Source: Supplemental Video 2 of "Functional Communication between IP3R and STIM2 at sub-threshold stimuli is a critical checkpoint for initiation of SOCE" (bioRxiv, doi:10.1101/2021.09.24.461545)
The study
The authors use CRISPR/Cas9 to put the fluorescent protein mVenus on the cell's own STIM2 in HEK293 cells (STIM2-KI line), and study where the protein is and how it behaves in resting and stimulated cells. STIM2 sits in the endoplasmic reticulum (ER) membrane, senses calcium inside the ER and helps regulate calcium entry across the plasma membrane.

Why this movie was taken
It is part of the basic description of tagged STIM2 in living cells given carbachol (CCh), an agonist that releases calcium from the ER. Single panel, greyscale: brightness is mVenus-STIM2. TIRF microscopy shows only the thin layer of the cell next to the coverslip. One frame every 15 s, 24 frames, printed clock 00:00 to 05:45 (min:s). Frames 1-8 are unstimulated ("Basal"); CCh is added at frame 9, about 2 min. The frame label says 100 µM CCh; the written legend says 1 µM, probably an error. No scale bar is given.

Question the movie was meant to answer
Does the STIM2 signal near the plasma membrane change after carbachol, in amount, brightness, position or movement, and if so when?

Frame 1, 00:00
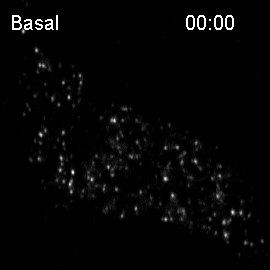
STIM2 spans the ER membrane, with a calcium-sensing EF-hand domain in the lumen and a cytosolic tail that can bind phosphoinositides in the plasma membrane and activate Orai1 calcium channels. Work elsewhere shows that its sensor binds calcium more weakly than STIM1's, so small drops in ER calcium, or even resting levels, can activate some of it. Active STIM2 then gathers at ER-plasma membrane junctions, where the two membranes lie some 10-25 nm apart. Carbachol will act on muscarinic receptors, which signal through Gq and phospholipase C to make IP3, opening ER calcium channels. The test is whether the resulting depletion brings more STIM2 to the cell surface.

These cells are unstimulated, yet STIM2 already sits in many discrete puncta across the footprints of what are probably two or more adjoining cells. The puncta vary in brightness, and some form short rows, perhaps along ER tubules or cell edges. Fainter, patchy signal between them may be unclustered STIM2 in nearby ER. Dark areas need not lack STIM2, since TIRF misses deeper ER. The pattern fits STIM2 pre-clustered at junctions at rest, but one frame cannot show whether the puncta are anchored or mobile, nor whether they are bound to Orai1.

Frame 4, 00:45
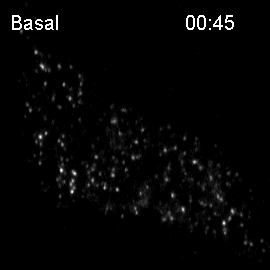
Unstimulated cells keep STIM2 at a largely stable set of ER-plasma membrane junctions while the amount at individual sites shifts. Many puncta hold their places for 45 s, including the short rows in the left-hand cell and the pair near the far tip of the right-hand cell. This partly settles the earlier question: many sites look anchored, probably by STIM2 tails and other tethers holding the plasma membrane. Individual molecules could still exchange through them unseen.

Other sites are less steady. A bright double punctum near the top of the central cell dims stepwise to a hazy spot, while a diffuse patch builds near that cell's lower edge. The patch is probably ER carrying unclustered STIM2 as it moves into the TIRF layer, since it lacks the compact form of new clusters. The dimming could mean STIM2 dispersing or the ER lifting slightly away. With no obvious overall gain, this turnover is the baseline that any carbachol response must exceed.

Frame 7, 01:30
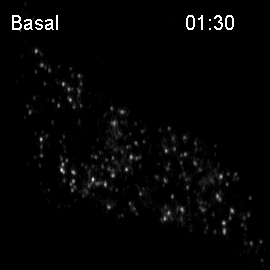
STIM2 at rest keeps reusing the same ER-plasma membrane sites, while the amount in each one rises and falls within 15-30 s. A close pair of puncta in the middle of the central cell nearly fades at 01:00, then returns in the same place by 01:15. That suggests the junction outlasts its bright phase, with STIM2 exchanging through it or the ER shifting slightly in depth. Other sites drift one way: a punctum between the central and right-hand cell areas dims steadily, as does the brightest cluster in the left-hand cell.

The diffuse patch near the central cell's lower edge thins out by 01:30 without condensing into puncta, while haze in the right-hand cell rearranges. This supports the earlier reading of ER moving in and out of the TIRF layer. The hazy spot near the top of the central cell also becomes compact again, so its dimming was not lasting loss. With no clear overall gain, only a sustained, widespread change after carbachol would stand out.

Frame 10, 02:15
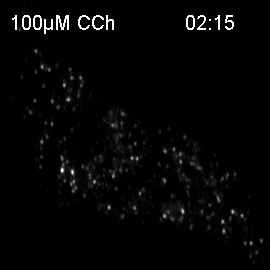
STIM2 shows no recruitment to ER-plasma membrane junctions in the first 15 s after carbachol; if anything, slightly less of it is seen at the cell surface. Signal at 02:00 and 02:15 is about a tenth below the resting average in the left-hand, central and right-hand cells alike, just under the lowest resting frame, with fewer bright puncta. The puncta are no wider, so defocus is unlikely; bleaching, the ER lifting slightly as solution is added, or phospholipase C consuming the PIP2 that helps hold STIM2 tails are all possible. The scaffold of sites persists through the addition, including the rows in the left-hand cell and the puncta at the far tip of the right-hand cell. Two clusters low in the left-hand cell stand out at 02:15, but tip puncta that brighten at 02:00 soon dim again, so single-frame gains remain within baseline flicker.

Some losses predate the agonist. By 01:45, one left-hand punctum has faded while its neighbour brightened, and bright sites in the right-hand cell had weakened. After addition, the compact punctum near the top of the central cell weakens as haze spreads around it, perhaps ER shifting or STIM2 dispersing.

A delay is plausible: carbachol must mix and generate IP3, then ER calcium must fall before more STIM2 activates and collects. This interval cannot yet separate slow recruitment from no recruitment.

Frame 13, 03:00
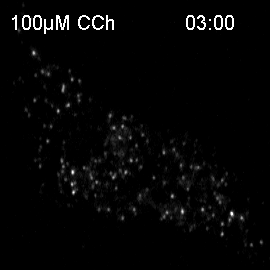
STIM2 is not yet being recruited across the cells a minute after carbachol. Signal at the surface of the left- and right-hand cells stays below its resting level, while the central cell only climbs back into its resting range by 03:00. The local gain lies near that cell's top: the compact punctum recovers at 02:30 and breaks up at 02:45, but several small puncta then build around it by 03:00 as the haze shifts toward the cell's middle. This would fit STIM2 beginning to activate as ER calcium falls, though ER coming closer to the coverslip could also reveal existing clusters.

Elsewhere, gains and losses roughly offset. Of the two bright clusters low in the left-hand cell at 02:15, one fades by 02:45 while the other peaks at 02:30 and remains, so the first was a passing fluctuation. Higher in that cell, a round punctum stretches into a short rod, probably STIM2 spreading along an ER tubule or two sites merging.

Between 02:30 and 03:00 puncta in all the cells shift the same way, but those in the upper part of the left-hand cell move about three times as far and close on its lower group. The small shared shift may be the sample moving; the extra suggests junctions carried by local membrane or cell movement.

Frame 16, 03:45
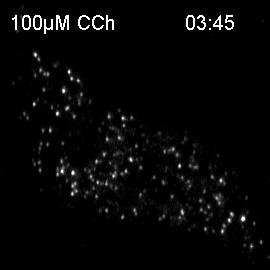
STIM2 is now building up at the surface of all the cells, the first change here that clearly exceeds baseline flicker. The signal returns to its resting level at 03:15, passes every resting frame at 03:30, about 90 s after carbachol, and by 03:45 is about a third above rest. Bright puncta rise from 46 at 03:00 to 80, with the largest gain in the left-hand cell; compact puncta also emerge along the central cell's left margin. This fits STIM2 activating as ER calcium falls and being trapped at junctions, many of them existing sites. Sharper focus is an unlikely cause, since the puncta keep the same width. The haze between them rises in about the same proportion, however, so STIM2 is not simply being drained from the visible ER into clusters: more of it is arriving from deeper ER, or the ER itself is coming closer to the coverslip.

The gain is uneven: near the right-hand tip one cluster brightens strongly while its neighbour dims. Near the central cell's top some of the early puncta brighten and others fade. The left-hand cell's rod is round again by 03:15, so its elongation was brief.

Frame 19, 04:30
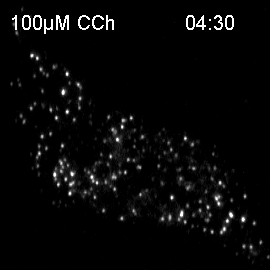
STIM2 keeps accumulating at the cell surface more than two minutes after carbachol, so this is a continuing recruitment and not a passing fluctuation. The signal climbs from about one-third to about two-thirds above its resting level, and bright puncta increase from 80 to about 100. Low in the left-hand cell, a crowded group of junctions gains bright puncta by 04:15 and keeps most of them. Along the central cell's left margin, puncta line up into a bright curved row by 04:15, and near the lower margin of the right-hand cell area several puncta stand out within a hazier patch at 04:30. STIM2 is probably still activating while ER calcium stays low, although haze rises along with the puncta, so closer ER-coverslip contact could contribute.

Other sites lose STIM2: a short row in the upper right-hand cell breaks up. Clusters therefore still turn over during stimulation.

Puncta in the upper left-hand cell keep moving toward its lower group, about four times as far as those in the right-hand cell, while the lower group hardly moves in that direction. A smaller sideways shift is shared by all the cells and may be stage drift. The difference suggests junctions carried as the left-hand cell shortens or moves locally.

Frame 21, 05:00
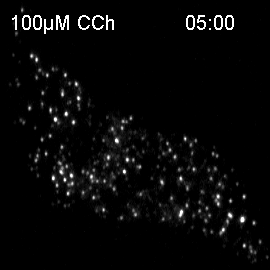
STIM2 recruitment slows three minutes into carbachol: the surface signal edges from about 70% to about 75% above rest, and the number of bright puncta is nearly level at a little over 100, about twice the resting number. Gains at some junctions are partly matched by losses at others. The crowded junctions low in the left-hand cell keep most of their bright puncta, and the large cluster near the right-hand tip remains bright. By 05:00 several compact puncta also stand out in the middle of the central cell. Meanwhile, a ring of puncta in that cell's lower left breaks up from 04:45 as haze fills its dark centre, probably because ER moves into the TIRF layer there and STIM2 redistributes.

Two puncta near the lower margin of the right-hand cell area fade into haze between 04:30 and 04:45, while their bright neighbour remains. The left-hand cell's large round punctum dims and lengthens by 05:00, while three sites below it brighten. STIM2 probably still exchanges among junctions while ER calcium is low, though neither calcium nor exchange is measured here.

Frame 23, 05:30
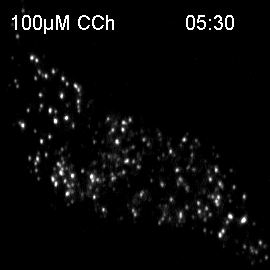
STIM2 is still increasing at the cell surface three and a half minutes into carbachol, now mostly in the left-hand cell, whose signal gains about a fifth in 30 s while the right-hand cell gains little and the central cell is level. Overall the signal reaches about 90% above rest at 05:30, but the number of bright puncta stays a little over 100, so existing junctions are filling more than new ones are appearing. Some gains build over successive frames: a faint pair at the left-hand cell's outer edge becomes a bright punctum, and several sites near the central cell's top sharpen. STIM2 is probably being captured there from the ER, though ER settling closer to the coverslip would look similar.

Losses continue alongside. Two of the compact puncta in the middle of the central cell at 05:00 fade, one gradually and one between 05:15 and 05:30, so that gain was only partly held. The bright lower-margin neighbour also weakens. In the left-hand cell, the large punctum is compact again by 05:15, and one of the three sites below it fades.

Puncta in that cell's upper part still drift toward its lower end while right-hand sites move far less, consistent with junctions carried by local cell movement.

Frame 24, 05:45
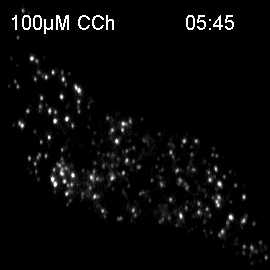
STIM2 ends the recording densely clustered at ER-plasma membrane junctions, with surface signal about 80% above rest after a small fall in the last 15 s. The fall comes from the central and right-hand cells; the left-hand cell holds its gain. There, the crowded lower junctions keep most of their puncta and one member of the upper row brightens, while a punctum along its outer side dims. The bright outer-edge punctum now resolves into a close pair, so STIM2 probably occupies two adjacent sites there. In the central cell, a faint pair becomes one brighter spot. The bright lower-margin site of the right-hand cell area persists, but the large cluster near the right-hand tip dims sharply within 15 s, so its earlier gain was not stable. One frame cannot show whether recruitment has begun to reverse.

Overall, STIM2 was pre-clustered at rest, dipped slightly as carbachol was added, then from about 90 s rose to nearly twice its resting level, unevenly and on a scaffold of which more than half already existed. Unchanged punctum width argues against refocusing, but without a membrane marker the movie cannot say how much of the gain is the ER coming closer to the coverslip.

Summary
STIM2 senses calcium inside the ER. When activated, it collects where the ER meets the plasma membrane, and there it can open Orai1 channels. Because its sensor binds calcium weakly [PMC6267984], some STIM2 is expected to be active at rest. In keeping with this, unstimulated cells (00:00-01:45) already held about 100 STIM2 puncta. Many kept their places while brightness at individual sites rose and fell within 15-30 s, and hazier patches came and went, probably as ER moved in and out of the TIRF layer.

Carbachol, added at about 02:00, should release ER calcium through IP3. The first change was a small dip: from 02:00 to 03:00 surface signal was about 10% below the resting average, cause unknown. It recovered at 03:15, exceeded every resting frame at 03:30, reached about 1.7 times rest at 04:30 and 1.9 times at 05:30, then eased to 1.8 at 05:45. Bright puncta roughly doubled, from about 50 to about 100 by 04:15, then levelled off while junctions kept filling, most in the left-hand cell. ER calcium, channel binding and calcium entry were not recorded, so activation by depletion is inferred.

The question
Yes, in this recording. STIM2 near the plasma membrane nearly doubles after carbachol, through brighter clusters at existing sites plus new or newly visible puncta; about 60% of the bright puncta at 05:15 can be followed back to before addition. The rise starts between 03:00 and 03:30 and is broad by 03:30, about 90 s after addition; compare 00:00 and 01:30 with 03:45, 05:00 and 05:30. The dark background is clipped to black and the brightest puncta saturate, so the ratios are approximate. Positions mostly persist. Puncta in the upper left-hand cell drift toward its lower group from the start, about twice as fast after 02:30, so a carbachol effect on movement is possible but unproven. Focus change is unlikely because punctum width stays the same, but haze rises in step with the puncta, so closer ER remains possible without a membrane marker or vehicle control. The study's companion recording of cells with IP3 receptors knocked down shows no overall rise over three minutes of 100 µM carbachol, which supports a need for IP3 receptors, though it is a different, fainter cell. A third recording, of cells lacking E-Syt2/3, does rise strongly at 100 µM, within about 30 s, so the delay here may partly be mixing.

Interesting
1. Sites outlast their bright phases: a central pair faded at 01:00 and returned in place at 01:15. Junctions may persist while STIM2 exchanges, or the ER may shift in depth. The flicker is clear, its cause uncertain. Faster two-channel TIRF with a junction marker such as MAPPER, plus FRAP, would separate these.

2. Puncta in the upper left-hand cell travel together toward its lower group, over four times as far as right-hand puncta across the movie, while the lower group moves little. That part of the cell may be shortening, carrying its junctions with it. I am confident of the drift, less of its cause; a smaller shift shared by all cells may be stage drift. Membrane and microtubule or actin markers, with cytoskeletal inhibitors and a vehicle control, would test this.

3. The gain is uneven, yet haze rises with it. The left-hand cell's lower group keeps filling, while a right-hand tip cluster brightens, then dims sharply at 05:45. Local ER calcium, phosphoinositides or STIM2 supply might differ, and extra STIM2 probably comes from ER beyond the TIRF layer or with ER moving closer. This is speculative; imaging ER calcium and PIP2 sensors and a general ER marker alongside STIM2, with per-site tracking, would test it.

